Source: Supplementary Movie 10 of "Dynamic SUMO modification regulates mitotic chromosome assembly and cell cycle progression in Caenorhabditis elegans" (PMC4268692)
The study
The authors use RNAi to deplete chosen proteins from C. elegans embryos and film the first embryonic mitosis, to test what attaching and removing SUMO does in cell division.

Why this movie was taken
It belongs to a set in which candidate SUMO-related chromosomal proteins are depleted one at a time; here capg-1(RNAi), which removes a condensin I subunit. One embryo is shown in two greyscale panels. The caption says left mCherry, right GFP, and names the strain as mCherry-H2B/GFP-AIR-2 (AIR-2 is Aurora B). The main text and the look of the frames instead suggest left mCherry-SUMO and right GFP-H2B (histone, marks chromatin), so the marker identity is not certain. One image every 10 s; the printed clock runs from 3'50" to 8'50", and its zero point is not stated. No scale bar. The grey bar and black area below the panels contain no image data.

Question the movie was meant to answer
Where is the left-panel signal relative to the chromatin, and how does its distribution and brightness change over time in an embryo depleted of CAPG-1?

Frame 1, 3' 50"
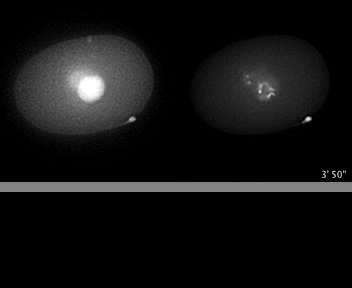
This is a one-cell C. elegans embryo nearing its first mitosis. Egg and sperm pronuclei meet, their envelopes break down, and a spindle aligns the holocentric chromosomes and separates them. SUMO is attached to target proteins by a conjugation cascade that includes the E3 ligase GEI-17, and proteases remove it, so its conjugates can change within minutes. CAPG-1 belongs to condensin I, which in other C. elegans work loads mainly after envelope breakdown; condensin II drives much of prophase compaction. The experiment asks whether the left-panel protein still reaches and leaves chromosomes without CAPG-1.

The embryo is now probably in late prophase. One pronucleus concentrates the left-panel protein throughout its round interior, while its chromatin is already thick, separate threads in the right panel. That mismatch fits mCherry-SUMO with GFP-H2B better than the caption's markers, since histone should follow the threads; saturation could hide any chromosomal enrichment. The sharp boundary suggests an envelope that still retains nuclear protein. The adjoining pronucleus has a few chromatin spots and only a faint haze of the left-panel protein, so it may lie out of focus or have begun leaking. The compact body at the embryo's edge, labelled in both panels, is probably a polar body.

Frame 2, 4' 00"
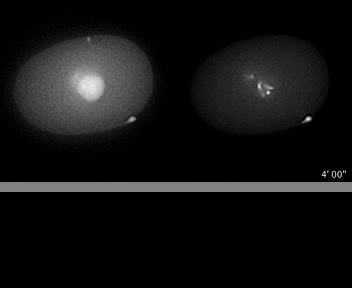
The nuclear envelope of the brighter pronucleus is probably becoming permeable, letting its soluble protein escape into the cytoplasm. Within 10 s, the left-panel protein falls from saturating to clearly lower levels and the nuclear border softens, while the polar body stays about as bright, which argues against bleaching. The pronucleus keeps its round outline, so the barrier has started to leak but much of the protein has not yet dispersed. The faint nucleoplasmic haze around the chromatin in the right panel also fades, as expected if unbound histone leaks out too; a small focus shift could contribute.

With saturation gone, the left-panel protein still fills the nucleus with only weak mottling and no threads matching the chromatin. Most of it therefore seems to be nucleoplasmic, which again favours SUMO over histone. The chromosomes remain thick and lie slightly closer together, still in two parental groups, so compaction this far has proceeded despite the CAPG-1 depletion.

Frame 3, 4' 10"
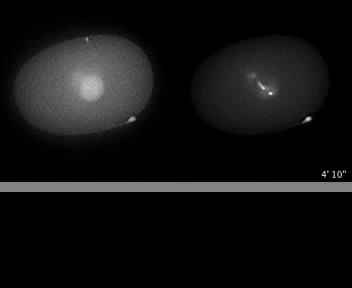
The leaking pronucleus keeps losing its soluble protein, so envelope permeabilisation is well under way. The left-panel protein drops by another clear step in 10 s while the polar body barely dims, and the adjoining pronucleus's faint haze also weakens. The nuclear region is still round and brighter than the cytoplasm, so remnants of the envelope or nuclear matrix probably slow the final mixing.

As this pool thins, faint specks of the left-panel protein appear at two places, one on the main chromatin bar and one beside the bright chromatin dot. They are only a few per cent brighter than the surrounding nucleoplasm. They could be the first visible chromosome-bound SUMO, emerging as the background falls, but a trace this weak could also be light leaking from the histone channel.

The chromosomes have changed from curved threads to a short, straight bar with a bright dot beside it, roughly in line with the fainter second group. Spindle microtubules may be starting to gather them, though threads turning or leaving focus could look similar. No segregation is visible.

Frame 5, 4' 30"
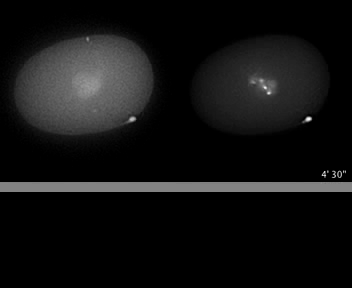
The nuclear pool is now almost mixed with the cytoplasm, so envelope breakdown has passed the point where a pronucleus can hold its soluble protein. Over 20 s the left-panel protein has lost its sharp round border and become a weak, broad haze, while the polar body remains bright. Nuclear matrix or membrane remnants probably keep this region slightly enriched.

Midway, at 4' 20", two faint left-panel specks lay about where the two brightest chromatin dots were. This modestly strengthens the case for chromosome-bound SUMO, but they are not distinct now, so stable accumulation without CAPG-1 is still unproven. Another speck, in the cytoplasm, has no chromatin counterpart.

The chromosomes have shifted from a bar and dots into a more continuous cluster of clumps, and the gap between the parental groups has nearly closed. Spindle microtubules are probably gathering them (prometaphase), now that the envelopes no longer separate them; focus also contributes. No metaphase plate has formed.

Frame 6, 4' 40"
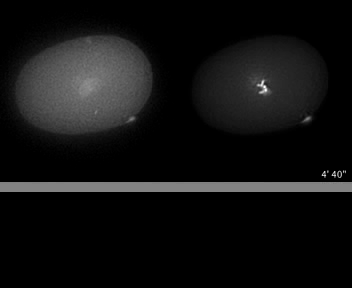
The chromosomes are now gathering into one compact group near the middle of the embryo, consistent with spindle microtubules capturing and drawing them together in prometaphase. In 10 s the extended row of chromatin clumps has become a tight cluster of short rods and dots, and only a faint haze remains where the second parental group lay. The rods still point in different directions, so there is no metaphase plate. Their distinct shapes show that substantial compaction is present despite CAPG-1 depletion, perhaps through condensin II or incomplete knockdown. The polar body blurs and dims in both panels, so a focus shift probably accounts for some of the sharpening and is a reason not to use it as a brightness reference here.

The left-panel protein has shrunk to a smaller, weak patch centred on the chromosomes, without resolving their rods. This could be residual protein in the spindle region or a little chromosome-bound SUMO; strong accumulation is not visible. The cytoplasmic speck persists, still without chromatin.

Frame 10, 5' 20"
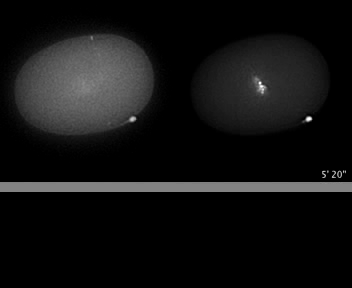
The chromosomes are still being rearranged in prometaphase and have begun to line up across the embryo's long axis, probably because spindle microtubules are pushing and pulling them toward a plate. Over 40 s their arrangement changed with nearly every image: a tight cluster, a loop with a tail, two short parallel rods, and now an oblique row of dots with a hazier end. The parallel rods looked like separating sets, but they did not move apart, so this was not anaphase. The row is still uneven, perhaps because alignment is incomplete, some chromosomes are out of focus, or condensin I loss has made them less orderly.

The left-panel protein's patch has faded to a barely detectable central glow, so the remaining nuclear pool has mixed further with the cytoplasm. The polar body brightens in both panels as it returns to focus, which argues against general bleaching. The glow is only a few per cent stronger over the chromatin than beside it, far less than H2B should show. Any SUMO on the chromosomes is at most a trace, and light from the histone channel could produce as much. The earlier cytoplasmic speck is gone, so it was not a stable chromosomal structure.

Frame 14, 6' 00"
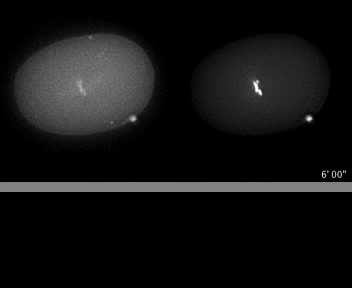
The embryo is approaching metaphase, and the left-panel protein, probably SUMO, is now accumulating on the chromosomes despite CAPG-1 depletion. A faint line appears at 5' 30" and strengthens to 6' 00", following the chromatin row closely, including its oblique lower end. This is the first sustained chromosomal signal. It emerges well after the chromosomes were already bright in the right panel, which fits SUMO conjugation on chromosomal proteins, probably through GEI-17, better than histone. Alignment and better focus concentrate both signals, so not all of the rise need be new conjugation. The line is still only modestly brighter than the cytoplasm, so most of the protein remains dispersed.

Spindle microtubules are probably drawing the chromosomes into a plate: separate dots merge into a nearly continuous bar, quickly by 5' 30" and then more gradually. A knob beside one end and a step near the other show that alignment is imperfect, perhaps because condensin I is reduced, or simply because congression is unfinished. The sister chromatids have not visibly separated.

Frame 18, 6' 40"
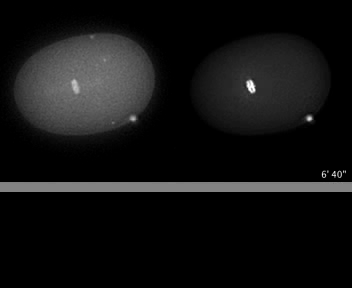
The embryo has just completed its metaphase plate and begun anaphase. The step and side knob merge into a straight bar by 6' 30", so the earlier irregularity was at least partly unfinished congression. By 6' 40" the chromatin has opened into two parallel bars, probably sister sets freed by separase cutting cohesin. Chromatin still joins them in places, which could be early separation or bridges from condensin I loss.

The left-panel protein, probably SUMO, kept building on the plate, from about 30% above the surrounding cytoplasm at 6' 00" to about 55% at 6' 30". It then widened within 10 s into a block covering both sister sets and began to weaken. The chromatin itself dips only slightly between its two bars, so blur is enough to fill so narrow a gap. The block therefore does not show whether SUMO stays on the separating chromosomes or already lies between them.

The plate also moved away from the polar body, which usually marks the anterior, so cortical forces are probably pulling the spindle posteriorly.

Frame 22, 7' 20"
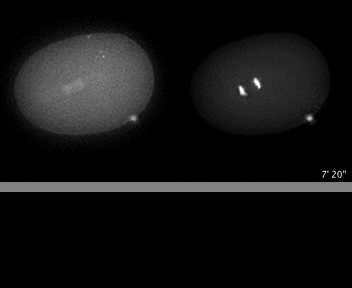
The embryo is in anaphase, and the sister chromatids are moving apart as two sets, probably mostly by spindle elongation. They are about 12% of the embryo's length apart by 7' 20". The small projections in their gap at 6' 50" and 7' 00" retract, leaving a short tail on the posterior set. No bridge remains visible at 7' 20", so the earlier links were probably sisters still resolving, although thin threads could be missed. The posterior set also swings across the axis more than the anterior one, consistent with unequal cortical pulling on spindle poles.

The left-panel protein, probably SUMO, splits into two bars by 6' 50", but it is also raised between them, where chromatin has almost gone. It then fades on the sister sets to about a third of its plate level, while the signal between them stays, leaving a weak band of nearly even strength by 7' 20". Part of the protein therefore probably lies on the central spindle. Chromatin brightness recovers after a focus dip at 7' 10" but the left-panel signal on it stays faint, favouring real loss, perhaps through SUMO removal by a protease such as ULP-4.

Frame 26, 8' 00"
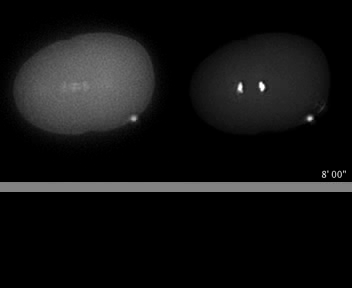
The embryo is in late anaphase and starting cytokinesis. The sister sets keep moving apart at a fairly even pace, from about 12% to 16% of the embryo's length over 40 s, while each becomes a shorter, compact clump. No bridge is visible, so chromosome separation has gone ahead despite CAPG-1 depletion. By 8' 00" opposing notches cut into the cortex level with the gap between the sets, where spindle signals probably direct RhoA-driven actomyosin constriction. They lie slightly toward the posterior, as expected for an unequal first division.

The spindle axis rocks, probably from cortical pulling on its poles, but the anterior chromatin swings more here, so the earlier posterior-biased swing is weak evidence for unequal pulling.

The left-panel protein, probably SUMO, resolves into a faint mark at each set and, from 7' 50", somewhat stronger streaks between them, where there is no chromatin. This strengthens the case for a central-spindle pool. Aurora B also occupies the central spindle at this stage, but in the same study's undepleted embryos it marks the chromosomes continuously from prophase to metaphase, which the left-panel protein did not. SUMO therefore remains the better reading. The signal stays weak, with no clear rebound.

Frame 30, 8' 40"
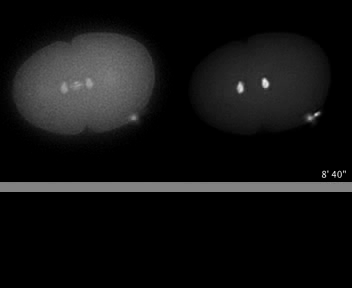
The embryo is entering telophase, and the left-panel protein, probably SUMO, is returning to the separated chromosomes. Its faint marks change little until 8' 20", begin to brighten at 8' 30", and become clear, filled spots matching both chromatin sets by 8' 40". Chromatin dims and broadens over the same 20 s, so focus alone does not explain the opposite change in the left panel. Envelopes are probably reforming and starting nuclear import, although renewed SUMO conjugation on chromatin could contribute.

The protein also persists as streaks between the sets, where chromatin is absent, so the central-spindle pool has not faded in these 40 s. Aurora B normally leaves anaphase chromosomes for the midzone, so this chromosomal rebound argues further against AIR-2.

The sister sets are still separating, from about 16% to 18% of the embryo's length, only a little more slowly than before, so the spindle is probably still elongating. Their broadening suggests early decondensation. The opposing furrows deepen between them but are far from meeting, as actomyosin probably tightens the ring. CAPG-1 depletion has blocked neither this return nor furrowing, though residual protein is possible.

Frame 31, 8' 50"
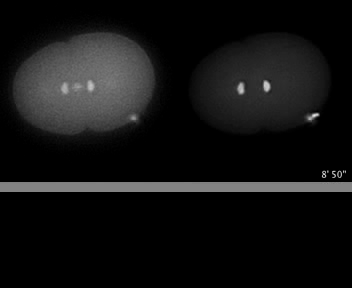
The embryo is continuing telophase, with the left-panel protein, probably SUMO, becoming more concentrated on both reforming daughter nuclei. It now fills both chromatin sets, a little more strongly on the anterior one, so the return seen at 8' 40" was not a single-frame flicker. Nuclear import through new envelopes probably drives it, but no envelope is resolved, and conjugation on chromatin could look the same.

The central-spindle pool is slightly fainter and less streaked, within the range it has shown since 7' 50", so a small focus shift could account for it. Chromatin becomes slightly larger and more even, consistent with early decondensation. The sets move only a little further apart, but single intervals have varied as much, so one image cannot show that elongation is ending. The furrows look no deeper, and the sharper notch is blunter, so ingression is not advancing visibly here.

By the movie's end, CAPG-1 depletion has not prevented SUMO's chromosomal arrival, decline or return, and the same order is seen in undepleted embryos from the same study. Knockdown efficiency and small changes in amount remain unknown.

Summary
Envelopes, spindle and SUMO enzymes together determine where nuclear proteins and chromosomes go during this first mitosis. At 3' 50" one pronucleus holds a concentrated left-panel protein, probably SUMO, around already compact chromosomes. Its envelope then leaks, and by about 4' 30" the pool has nearly mixed with the cytoplasm. The two parental chromosome groups merge and rearrange in prometaphase, probably moved by spindle microtubules, and form a plate by 6' 30". From 5' 30" the left-panel protein builds up on this chromatin. Sister sets part at 6' 40" and move apart with no visible bridge by 7' 20", as the plate-stage signal falls to about a third, perhaps through protease removal. A weak pool remains between the sets, which keep separating until at least 8' 40". Furrows appear by 8' 00", slightly toward the posterior, and have not met by the end. From about 8' 30" the protein returns to both sets, probably by import into reforming nuclei, renewed conjugation, or both.

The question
The movie largely answers it for location and order. The left-panel signal fills the nucleus around the chromatin at 3' 50", then disperses by 4' 30", leaving at most a trace on chromosomes. It follows the chromatin from 5' 30" (clear at 6' 00"), reaches about 55% above the cytoplasm at 6' 30", and drops to a weak band over the sets and their gap by 7' 20". It starts to return at 8' 30" and fills both sets at 8' 40" and 8' 50", with a fainter midzone pool. The same study's undepleted mCherry-SUMO embryos show the same order. Leakage to anaphase takes about 160 s here and about 180 to 210 s in two of them; anaphase to return takes about two minutes here and 90 to 120 s in them. CAPG-1 depletion therefore causes no visible block or delay. This match, and Aurora B's different pattern, make SUMO and H2B the likely markers. Amounts are not settled: early saturation, focus shifts, unequal display scaling, single embryos and unknown knockdown prevent judging a modest change.

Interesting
1. Chromosomal signal lags the start of envelope leakage by about 90 s, although chromosomes are compact earlier. Two undepleted embryos lag by about 100 to 140 s, so CAPG-1 loss does not cause it. SUMO conjugation may await a mitotic switch or GEI-17 recruitment. Moderately sure, since misalignment and focus could hide early signal. Test: z-stacks measuring SUMO and GEI-17 per chromatin area, with and without GEI-17.

2. A left-panel pool lies between the sister sets, present as they part and clearest from 7' 50", where chromatin is absent. Two undepleted embryos show it too, one with it overlapping Aurora B, while a third shows almost none, so it is probably not caused by the depletion. It could be SUMO conjugates on central-spindle proteins. Sure of the location, unsure of the substrates and of why embryos differ. Test: image SUMO with tubulin and AIR-2 in many embryos, and compare a SUMO mutant that cannot be conjugated.

3. Anaphase looks clean by 7' 20", although blocking both condensins through SMC-4 causes heavy bridging in C. elegans embryos, and condensin I appears to be needed for segregation [PMC4521082]. Condensin II may compensate, or knockdown may be incomplete. Low confidence: this is one embryo, and thin threads could be missed. Test: measure remaining CAPG-1, score bridges in many embryos, and co-deplete a condensin II subunit.

